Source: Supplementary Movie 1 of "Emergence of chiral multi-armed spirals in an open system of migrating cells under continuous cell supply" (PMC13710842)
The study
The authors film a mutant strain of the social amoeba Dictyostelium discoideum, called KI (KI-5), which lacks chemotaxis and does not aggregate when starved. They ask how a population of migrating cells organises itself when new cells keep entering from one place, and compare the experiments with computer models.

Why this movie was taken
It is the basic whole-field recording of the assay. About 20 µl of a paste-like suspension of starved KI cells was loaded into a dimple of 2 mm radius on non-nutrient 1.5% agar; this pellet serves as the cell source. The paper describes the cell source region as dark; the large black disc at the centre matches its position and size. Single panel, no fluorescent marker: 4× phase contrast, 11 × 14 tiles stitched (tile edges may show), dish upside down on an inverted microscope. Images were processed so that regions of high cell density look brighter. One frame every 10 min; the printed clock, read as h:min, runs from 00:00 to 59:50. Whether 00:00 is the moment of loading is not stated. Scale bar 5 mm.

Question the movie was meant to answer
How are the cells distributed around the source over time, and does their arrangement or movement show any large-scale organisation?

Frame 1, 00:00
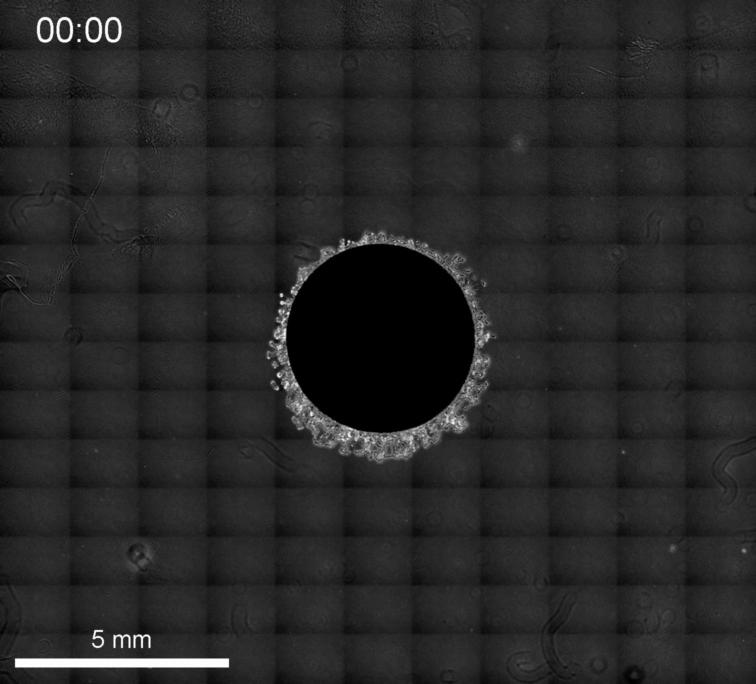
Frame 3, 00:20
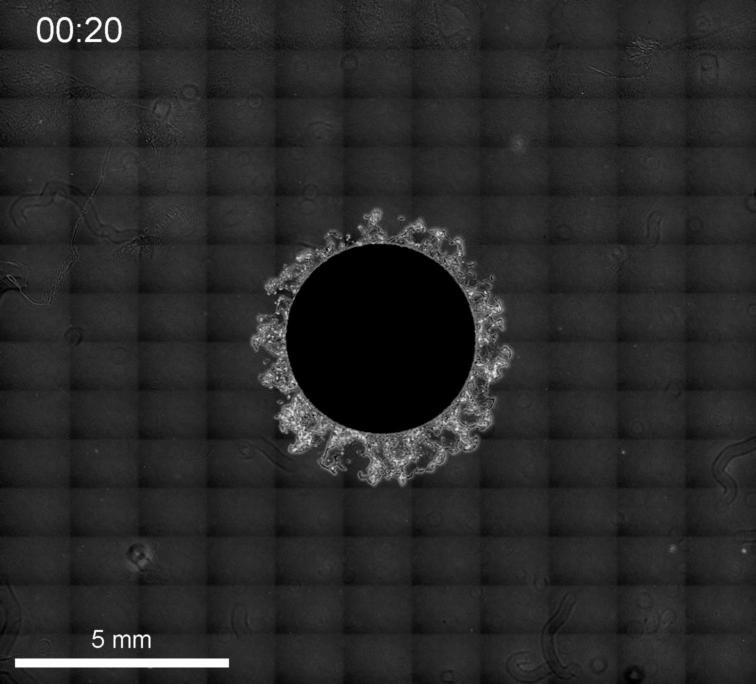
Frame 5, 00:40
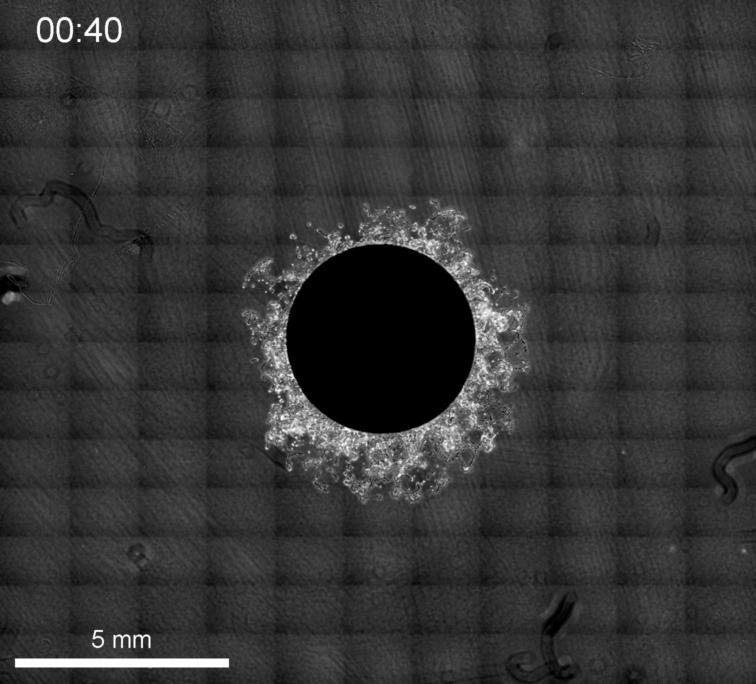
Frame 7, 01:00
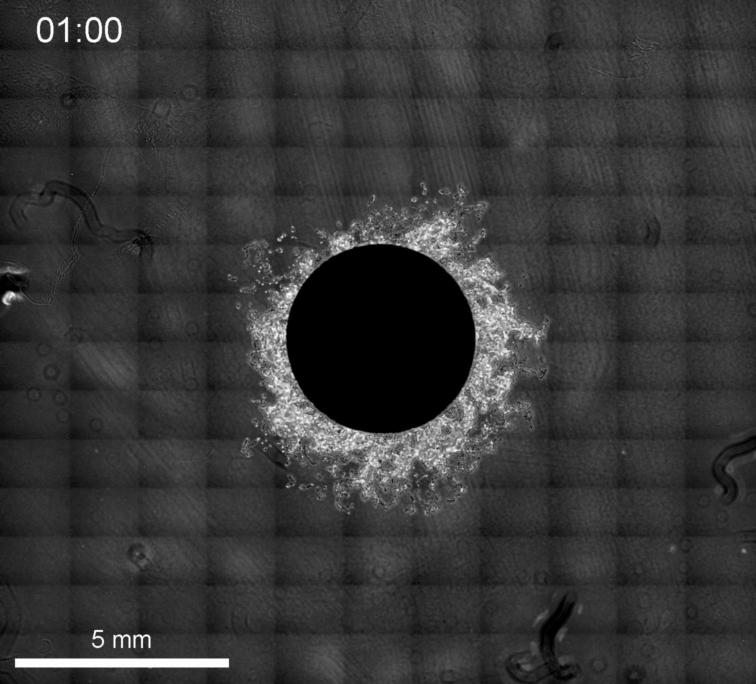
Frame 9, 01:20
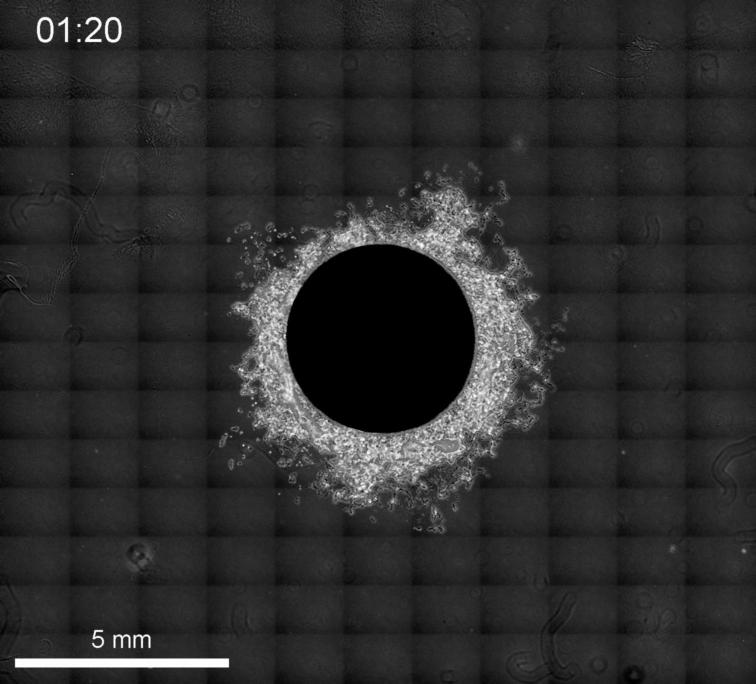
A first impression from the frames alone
One sense of rotation appears in nearly every sector too early for neighbours to have passed it around the rim. The notes record clockwise drift (as displayed) in nearly every sector by 00:40-01:20, while the margin is still broken lobes and clumps. Half the circumference at about 2.4 mm radius is about 7.5 mm. At 20-30 µm/min, a direction passed only by contact between crawling cells would need about 4-6 h to go half way round. So the shared sense was probably not negotiated on the agar within 40 min. It could come from a turning bias of each cell, amplified by contact; from a rotation already set up inside the packed pellet; or from a swirl or torque imposed at loading. Every later arm has this sense, so its origin matters for the whole pattern. The viewing side affects the displayed sense.

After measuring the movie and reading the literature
Amoebae start turning clockwise all around early
In one film of amoebae spilling from a pellet, the ragged rim first spreads without net rotation, and by 40 to 60 minutes 21 of 24 sectors drift clockwise, which fits the slight built-in turning bias that the authors report, although that cause was not tested here.

What I could not test comes first: the cause. No film here reverses a loading swirl, repeats the dish or follows single cells during the first hour, and my one check of the proposed cell bias did not support it.

What is seen is solid for this one dish. I unwrapped each frame around the source and measured angular shift between frames; a synthetic rotation was read correctly and empty agar did not rotate. In the first ten minutes the ragged margin has no net drift, 0.00° [-0.5,0.5]. Drift then grows clockwise, from 3.6 µm/min to about 8 near one hour and about 20 near two hours. Sector agreement grows too: 13 of 24 clockwise in frames 1-3 (P=0.13), 16 in 3-5 (P=0.03), 21 in 5-7 and 22 in 7-9 (both P<0.001). The reader's "nearly every sector" is right from 00:40-01:00 but early for 00:20. No sector is significant alone.

Was it too early to be passed round the rim? From a single origin at crawling speed, yes. Several origins are not excluded, since clockwise sectors cluster slightly in frames 1-3 (P=0.04), though not in frames 3-5 (P=0.50).

Of the origins offered, the ramp favours gradual bending over a rotation delivered ready-made. The bend I infer, about 0.4-0.5° per minute, is within reach of the published biases: 0.8° for wild type and 1.6-3.2° for this mutant. The authors' chiral model, with no swirl, reaches 12 of 12 sectors clockwise, against 8 of 12 with weaker bias, though more slowly than the dish.

Against this, tracking 440 objects in the sparse-cell movie under the authors' selection limits gave counterclockwise point estimates at all four lags, none different from zero. Calibration showed that this test cannot resolve 2° per minute. A looser selection can, at about half strength, and found none. I sampled at half the authors' rate. I therefore put the bias explanation at about 70%.

It is also the source paper's own explanation. Its model text describes cells moving outward and then bending clockwise, but in the dish its earliest rotation data are from 8.4 h, and its full-length angle-time plot lies outside the early margin. Only timing and sector agreement are added here.

Finally, the one-sense picture is incomplete. From about 2 to 10 h, features beside the source move counterclockwise, in 24 of 24 sectors in frames 16-25, while the ring beyond goes clockwise. Ten-minute sampling cannot separate counterflow of cells from a pattern moving backward. I found no mention of it in the paper.

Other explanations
1. Rotation already organised inside the pellet (about 12%). For: interior unseen; cells packed together for an unrecorded time. Against: frames 1-2 give 0.00° [-0.5,0.5] and the drift grows with time; the innermost ring is the least rotational early. Not excluded.
2. Swirl or torque at loading (about 5%). Against: cells leave the pellet only 'after a few hours', no drift at first, same sense in the authors' N=3. No counter-swirl test exists.
3. Direction arising in a few places and spread by contact (about 8%). For: slight clustering of clockwise sectors in frames 1-3 (P=0.04). Against: 16 of 24 sectors already agree in frames 3-5 with no clustering (P=0.50) and 21 of 24 in frames 5-7, when the margin is still lobed. The 4-6 h figure is right for one origin and crawling speed only; several origins, or an alignment wave faster than a cell, would be quicker.
4. Stage drift, dish rotation or stitching (<1%): empty agar lag 0, disc fixed.
5. Correlation bias (<2%): controls read correctly; the same code returns zero in frames 1-2 and counterclockwise near the rim later.
6. Unlisted causes: the remainder.

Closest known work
Nearest: PMC13710842 (source, opened): same system, sense and explanation; left over here is only the timing and sector agreement in the first two hours of one dish. PMC5736583 (Tamada & Igarashi 2017, opened): wild-type cells turn clockwise about 0.8°/min; single cells, no collective onset. PMC7213982 (eLife 2020, opened by keyword): KI travelling bands by contact following; no chirality in the passages read. PMC10942803 and PMC9729015 (not opened, abstracts only): mammalian cell handedness on ring patterns or in monolayers.

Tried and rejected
Single-pair, single-sector lags: too noisy (peaks to ±20°), pooled instead. Per-sector null: none significant clockwise. Narrow band following the front: same sign, noisier, interval 8-9 crosses zero. Automated front radius: inflated by isolated cells after about frame 6, only frames 1-5 used. Movie 3 turning bias: tried with nearest-neighbour and assignment linking, two link limits, five lags, size splits, the authors' selection and injected-bias calibration; no robust clockwise bias. Movies 2, 6 and 7 not analysed.

